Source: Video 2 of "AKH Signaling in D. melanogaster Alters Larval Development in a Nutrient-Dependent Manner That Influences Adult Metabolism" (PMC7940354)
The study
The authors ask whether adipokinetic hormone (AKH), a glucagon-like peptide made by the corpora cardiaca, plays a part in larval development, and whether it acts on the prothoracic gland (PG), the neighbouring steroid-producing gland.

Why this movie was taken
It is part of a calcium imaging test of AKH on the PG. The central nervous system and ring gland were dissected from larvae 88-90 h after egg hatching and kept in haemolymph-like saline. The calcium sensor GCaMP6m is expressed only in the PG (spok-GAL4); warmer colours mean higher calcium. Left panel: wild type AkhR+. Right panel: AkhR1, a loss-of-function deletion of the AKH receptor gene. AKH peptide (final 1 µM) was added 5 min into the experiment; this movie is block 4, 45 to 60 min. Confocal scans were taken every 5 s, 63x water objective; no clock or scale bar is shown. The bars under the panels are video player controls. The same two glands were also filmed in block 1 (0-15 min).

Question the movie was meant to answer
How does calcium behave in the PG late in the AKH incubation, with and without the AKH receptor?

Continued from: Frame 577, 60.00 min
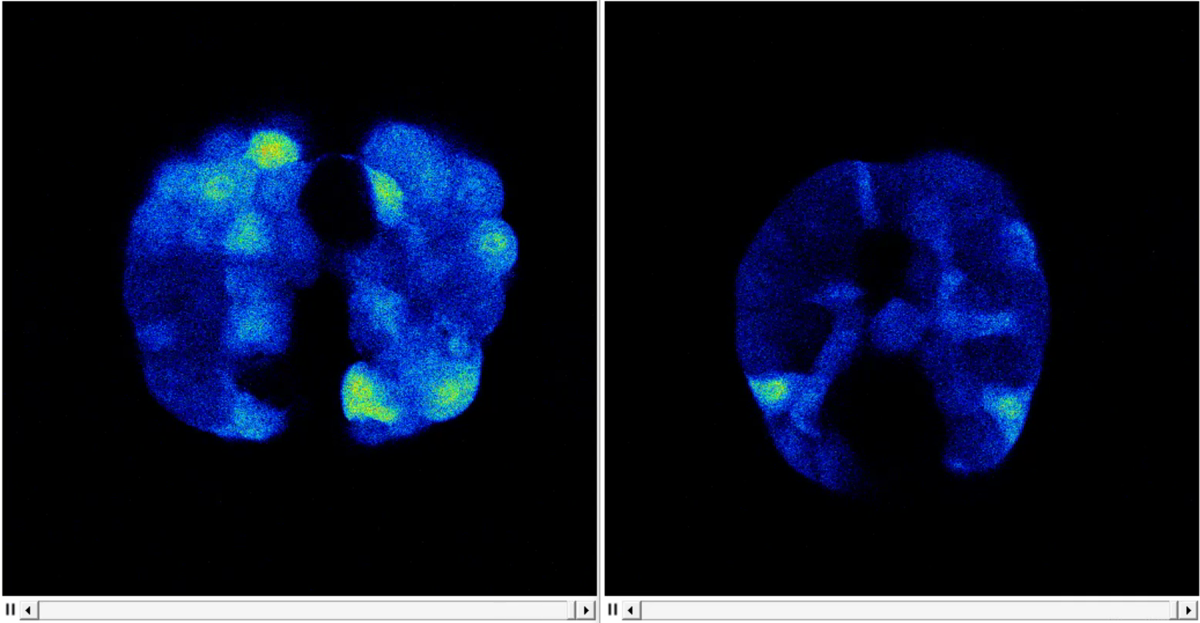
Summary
The PG's large secretory cells make ecdysone, and calcium is thought to promote its release. Cytosolic calcium rises through store release or membrane entry, and pumps then clear it. The wild-type gland stayed active throughout the block. One lateral cell ended an event by about 45.7 min and fired again near 48.1, 52.0, 55.2 and 58.6 min, each time for about a minute. In all four firings a small cell on its midline side rose first, by roughly 10-30 s at half height. Another cell of that lobe peaked twice (51.2 and 51.95 min), a midline-side cell of the other lobe rose near 50.7 and again from 53.7 min, and a cell bordering the midline cavity gave repeated small peaks, joined late by a large front cell opposite (56.5-60 min). No wave crossed the gland; most events stayed within one cell or a small neighbourhood. The AkhR1 gland fired one clear single-cell transient (46.98 to about 48.4 min), with a weak flicker of about 10 s in the opposite lobe at its onset, and was then quiet. Some cells in both genotypes stayed bright all along, through sustained calcium or more sensor. Tissue movement (AkhR1 near 51.3 min, wild type at 53.7 and 54.5-55.4 min) explains other apparent changes, including the rise and fall of the strongest wild-type cell.

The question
Partly answered. Late in AKH incubation, wild-type PG cells signal repeatedly and locally: the lateral cell is high at 45.00, 52.50 and 55.36 min but low at 50.21 and 60.00 min. The AkhR1 gland looks nearly the same in all five. So PG cells can raise calcium without AkhR, but did so far less often here. In block 1, neither gland fired a clear local transient in the 5 min before AKH or the following minutes, so the wild-type activity developed later. Both glands brightened as a whole at about 5.5-6 min; since AkhR1 did so too, that step needs no AkhR and may come from the addition itself. This timing and contrast fit AKH acting slowly through AkhR on the PG. They do not prove it: there is one gland per genotype and no saline-only control, and the AkhR1 gland moves after 12 min in block 1. Another wild-type gland in the same block, under TTX, fired much more often than this one, so sodium-dependent nerve firing is not required for PG activity, and wild-type glands vary widely.

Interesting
1. The wild-type lateral cell may be a slow oscillator, with onsets about 3-4 min apart from 48 min. In fat body, AKH drives calcium oscillations with an intrinsic period of about 200 s (PMC11696257), a similar pace. Store refilling or IP3-receptor recovery could set the interval. Confidence is high that one site repeats, low that it is truly periodic. Longer recordings, then SERCA or IP3-receptor knockdown, would test this.

2. The small inner cell led the lateral cell four times out of four. It may be a local pacemaker signalling through gap junctions, or both may answer one input with different delays. The dim tissue behind never joins, so any coupling is selective. I am confident of the order and the border, unsure of their cause. Innexin knockdown, dye coupling and ablation of the inner cell would separate these.

3. Small edge cells stay bright in both genotypes, most clearly in AkhR1. They could hold high calcium independently of AkhR, be stressed, or contain more sensor. Confidence is high that the signal persists, low about its meaning. A ratiometric sensor, calcium-free saline and a viability dye would tell.

